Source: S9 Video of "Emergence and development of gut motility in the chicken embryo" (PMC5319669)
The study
The authors dissect guts from chicken embryos of different ages (embryonic days E4 to E9), film them by time-lapse and measure any contractions of the gut wall: where they occur, and their frequency, speed and amplitude. They also keep some guts in organ culture to follow them outside the embryo.

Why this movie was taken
It belongs to the organ culture experiment. A gut (hindgut to stomach, mesentery removed) was dissected from an E4 embryo and kept for 1 day in a dish with a shallow layer of DMEM and penicillin-streptomycin at 37.5°C in 5% CO2. Cultured guts were filmed daily in their dish for about 20 min, for up to 7 days; the measurements were made in the jejunum. Single panel, greyscale, low-magnification binocular microscope with a black-and-white camera; no stain or fluorescent marker is mentioned, and no drug. The frames do not label the gut regions. 4 s per frame, 00:00 to 13:32 min:sec on the printed clock. Scale bar 1000 µm.

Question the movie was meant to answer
Does an E4 gut cultured for 1 day show any movement of its wall and, if so, where, how often and in what pattern?

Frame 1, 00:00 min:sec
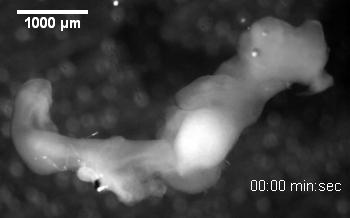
The explant is an embryonic chick gut: an endodermal epithelial tube wrapped in mesenchyme whose outer cells are becoming smooth muscle. In a mature gut, rings of circular muscle contract in sequence to narrow the lumen and push its contents along, coordinated by enteric neurons and interstitial cells of Cajal. At E4 that machinery is immature. From other work, neural crest cells are still colonising the gut from the stomach tailward, and in the chick propagating waves appear around E6, as the circular muscle ring becomes continuous. They depend on calcium, not neuronal firing, and can spread through the muscle itself.

The experiment asks whether one day in culture, without blood supply or mesentery, lets the wall mature enough to contract, and where and how often.

The gut is now a single intact but irregular organ a few millimetres long, with smooth outlines along most of its wall. One end is a slim, curved tube, the other a broad lobe, with a dense bulge between them; the broad end is probably the stomach side, though no region is labelled. Brightness here reflects unstained tissue thickness and scatter, not muscle or activity. I see no clear constriction ring, but a single frame cannot separate a resting wall from one between contractions.

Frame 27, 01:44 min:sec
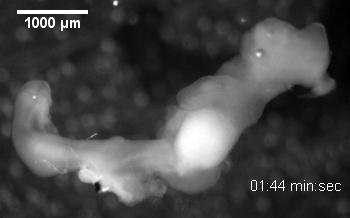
The gut wall shows no clear contraction in this interval: no ring of narrowing forms or travels along the tube, and the dense middle stays almost still. Instead, the explant slowly uncurls. The broad lobe swings about 45 µm outward on the neck in 104 s, and the slim limb swings about 30 µm to the same side, so the curve between them opens. Because the middle holds its place, the dish cannot simply have shifted as a whole.

A circular-muscle wave would pinch the tube, pass on and let it relax, so this slow bend does not look like one. The movement lies across the view, and if the dish is seen from above it is not simply sinking. The wall is probably releasing bending stress left by handling or by removal of the mesentery, although a slow change in muscle tone could also bend it. The circular muscle may still be too immature to contract together, but under two minutes could fall between infrequent waves, and a shallow constriction could be missed at this magnification.

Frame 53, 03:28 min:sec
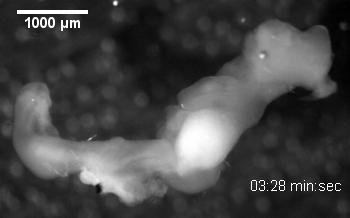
The gut wall still shows no clear contraction. The slim limb, dense middle and neck show no narrowing that appears and then relaxes. What continues is the slow uncurling of the two ends: the broad lobe swings another 40 µm or so in an arc around the middle, and the slim limb swings about 30 µm at its bend, carrying its tip along by about 25 µm. The lobe's pace is close to that of the previous interval.

This steadiness weakens the idea of a contraction, since active circular muscle would more likely narrow the wall locally and then recover; a gradual loss of tone is harder to exclude. Both ends turn with little deformation while the middle holds, so the explant is probably still unbending passively. After about three and a half minutes, frequent, strong waves look unlikely. The circular muscle may not yet contract as a coordinated ring, though rare, brief or shallow contractions could still be missed.

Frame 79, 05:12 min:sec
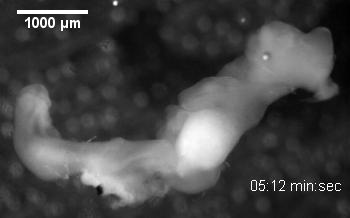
The gut wall remains quiet: through a little over five minutes, I see no part of the tube narrow and reopen. No ring travels along the slim limb, bend or neck.

The explant continues to uncurl at a similar or slightly slower pace. The broad lobe swings nearly 40 µm further, the slim limb about 28 µm at its bend, and its tip about 20 µm. The ragged tissue on the outer side of the slim limb, perhaps a remnant of the cut mesentery, is carried along by just over 20 µm, while the dense middle barely moves. A loose, out-of-focus particle drifts up to this ragged edge at the end of the interval and blurs its outline, so the tissue itself has probably not loosened.

In other work, early embryonic waves recur roughly every minute or so, so regular strong waves look increasingly unlikely here. Probably the circular muscle is not yet continuous or excitable enough to sustain them, although shallow or very brief twitches could still be missed.

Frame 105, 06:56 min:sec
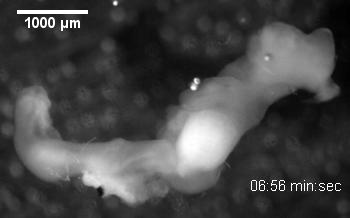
The gut wall still makes no visible contraction. No narrowing forms or travels in the slim limb, bend or neck, so nearly seven minutes have passed without a detectable wave.

A bright paired particle shows that the medium is moving. It comes from the medium outside the slim limb, crosses in front of the limb and the edge of the dense middle, and leaves the tissue's outline near the neck. It covers over 1.5 mm in about 90 s, quickly at first and then more slowly. Because it crosses the wall's outline from outside and the wall does not deform, it is probably debris carried over the explant, not lumen content pushed by peristalsis.

The uncurling itself is slower: the broad lobe, the bend of the slim limb and its tip each move only about 20 µm. A decaying movement is what a soft body releasing stored bending would show; the particle's passage does not show that currents move the gut. The muscle probably still lacks coordinated activity, though very shallow contractions remain possible.

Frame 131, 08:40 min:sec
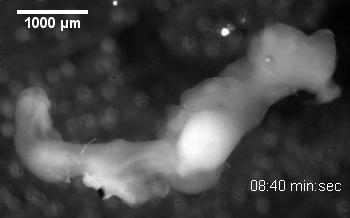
The gut wall stays mechanically silent through almost nine minutes. The slim limb, bend and neck show no pinch that forms and relaxes, and the folds of tissue above the dense bulge neither tighten nor travel. The broad lobe and the bend of the slim limb each creep about 20 µm and the slim tip slightly less, as slowly as in the last interval, so the early uncurling has largely run down.

The paired particle now wanders back and forth beside the neck and lobe, covering several hundred µm within 20 s and reversing more than once. The gut does not follow these reversals, which favours relaxation of the tissue itself over pushing by currents.

One day of culture brings this gut to a nominal E5, before the E6 onset of propagating waves known from other work. Fresh E5 guts are not wholly still, however: local, irregular and discontinuous contractions have been described (PMC8874353), and the same study's fresh E5 gut pulses locally about once a minute. At this age smooth muscle actin marks only part of the gut (PMC12680748). Probably the circular muscle here does not yet form a continuous, coupled ring, and it may lag behind its age in the embryo; shallow local twitches could escape detection.

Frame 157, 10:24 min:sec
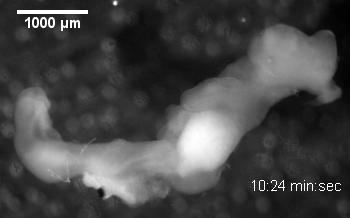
The slim limb briefly reverses its slow swing. From about 08:48 to 09:04 its bend jumps back by about 35 µm, the ragged tissue by about 28 µm and the tip by about 19 µm; they then drift forward again and regain their earlier position by about 10:24. The dense middle moves about 10 µm or less, and the broad lobe barely responds and keeps creeping outward, by about 15-20 µm over the interval.

This is the one quick, recovering movement so far, but it does not look like peristalsis. The tip, bend and ragged tissue start together within one 4 s step, nothing travels along the tube, and the hook's width does not clearly change. The lower edge of the limb moves more than the upper one, as it also does during the slow swing, so a small apparent thinning there fits bending. A jolt, a shift of the medium or a snagged thread letting go could flex the limb this way; a brief one-sided muscle shortening is possible and cannot be excluded. The paired particle turns at about the same time, but similar turns earlier left the limb unmoved.

No rhythmic narrowing appears, so the wall remains without detectable peristalsis past ten minutes. Missing nerves are an unlikely cause, because the first embryonic waves known from other work do not need neuronal firing. Immature circular muscle remains the likelier explanation, with injury or poor adaptation to culture as alternatives.

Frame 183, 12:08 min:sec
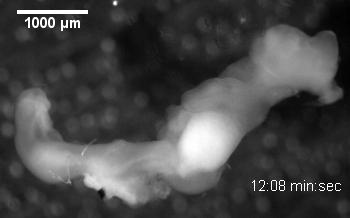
The gut wall stays silent past twelve minutes: no ring of narrowing forms in the slim limb, bend or neck, and the folds beside the dense middle keep their spacing. The remaining motion is a creep of about 10-20 µm, and the ends and the dense middle now shift in roughly the same direction. The explant is therefore sliding slightly as a whole more than bending, which suits a soft body close to rest and gives no sign of muscle shortening.

A thin fibre across the slim limb curls while the wall beneath keeps its width, so it is probably loose. The speck I used to follow the broad lobe is no longer visible there, so it may have been debris and was a weak marker of the wall; the lobe's unchanged outline is better evidence that it moves without local contraction.

With early waves recurring roughly every minute in other work, several should have passed by now. Circular muscle too immature for coordinated contraction remains the likeliest explanation, though the movie cannot show its cells directly.

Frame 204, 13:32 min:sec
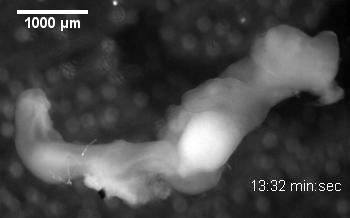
The gut wall ends the movie without a detectable peristaltic contraction. The slim limb, bend and neck show no pinch forming, travelling or relaxing, and the neck's free edge keeps its contour. The broad lobe creeps outward by only about 10-15 µm and the slim tip hardly moves, so the explant is now close to mechanical rest. Faint particles drift in the medium beside the gut without moving it.

Over 13.5 minutes, then, this gut shows slow uncurling and one brief flexing of the slim limb around 09:00, of unknown cause, which did not repeat at that size. It shows no rhythmic wall movement, and so no frequency or pattern to measure. After one day in culture its circular muscle is probably still too immature or too weakly coupled to contract as a ring. Contractions too shallow for this magnification remain possible, as does muscle silenced by dissection or culture. Filming this same gut on later days would test whether it can still mature.

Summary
In the mature gut, circular smooth muscle pinches the tube, and the pinch travels to push contents along. From other work, the first propagating chick waves (around E6) spread through muscle by calcium signalling without needing nerves, and irregular, discontinuous contractions are reported at E5 (PMC8874353). This gut, nominally E5 after one day in culture, made no visible rhythmic or travelling contraction from 00:00 to 13:32.

Its main movement was a slow uncurling. The broad lobe swung outward by about 210 µm and the slim limb by about 150 µm at its bend, while the dense middle shifted only about 60 µm. Most of this came before 06:56, after which the movement ran down. One exception interrupted it: from about 08:48 to 09:04 the slim limb flexed back by about 35 µm at its bend, then recovered over roughly 80 s, while the lobe hardly moved. A paired particle crossed in front of the gut from about 05:20 and wandered beside it until about 10:00 without the wall following it in general. Passive release of bending best explains the slow movement. Immature or weakly coupled circular muscle probably explains the lack of waves.

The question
Probably no: I saw no peristaltic wall movement, so there is no frequency or pattern to report. No pinch formed, travelled and relaxed, and no part of the tissue moved with a clear rhythm. The same study's fresh E5 gut pulses locally about 0.9 times a minute, its E6 gut about 0.7, and an E4 gut cultured for six days about 1.6; comparable rhythms would probably have shown here.

The one candidate for active movement is the flexing of the slim limb near 09:00. It began everywhere in the limb within 4 s and happened only once at that size, so a jolt, snag or shift of the medium is as plausible as muscle shortening. Shallow contractions could be missed at this magnification, very brief ones could fall between frames 4 s apart, and 13.5 minutes of one gut cannot exclude rare events. The jejunum is unlabelled, and the cause of the silence is not shown.

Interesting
1. The slim limb flexed back quickly at 08:48-09:04 and recovered slowly, while the lobe hardly responded. I am confident of the movement, not of its cause: a single early contraction, a mechanical jolt or a snag could produce it. Calcium imaging, or the same filming in calcium-free medium, would separate these.

2. Both arms uncurled quickly at first and then slowed, while the middle stayed nearly fixed. This could be viscoelastic relaxation after handling or removal of the mesentery, or loss of resting muscle tone. I am fairly confident of the slowing, less so of its cause. Compare guts in calcium-free medium, or fixed guts, after identical handling.

3. The folds beside the dense bulge and the rim of the slim tip look smoother at 00:00 and bumpier by 13:32. Surface cells might be rounding or loosening, or the tissue may only have tilted or changed focus. My confidence is low. Higher-magnification filming with membrane and cell-death dyes would tell.

4. The dense bulge scatters far more light than the tube throughout. It could be thick mesenchyme, for example future gizzard muscle, a folded loop, or a dying, oxygen-starved core. Its brightness is certain, its identity is not. Sections stained for smooth muscle actin and cleaved caspase-3, beside a fresh E5 gut, would separate these.

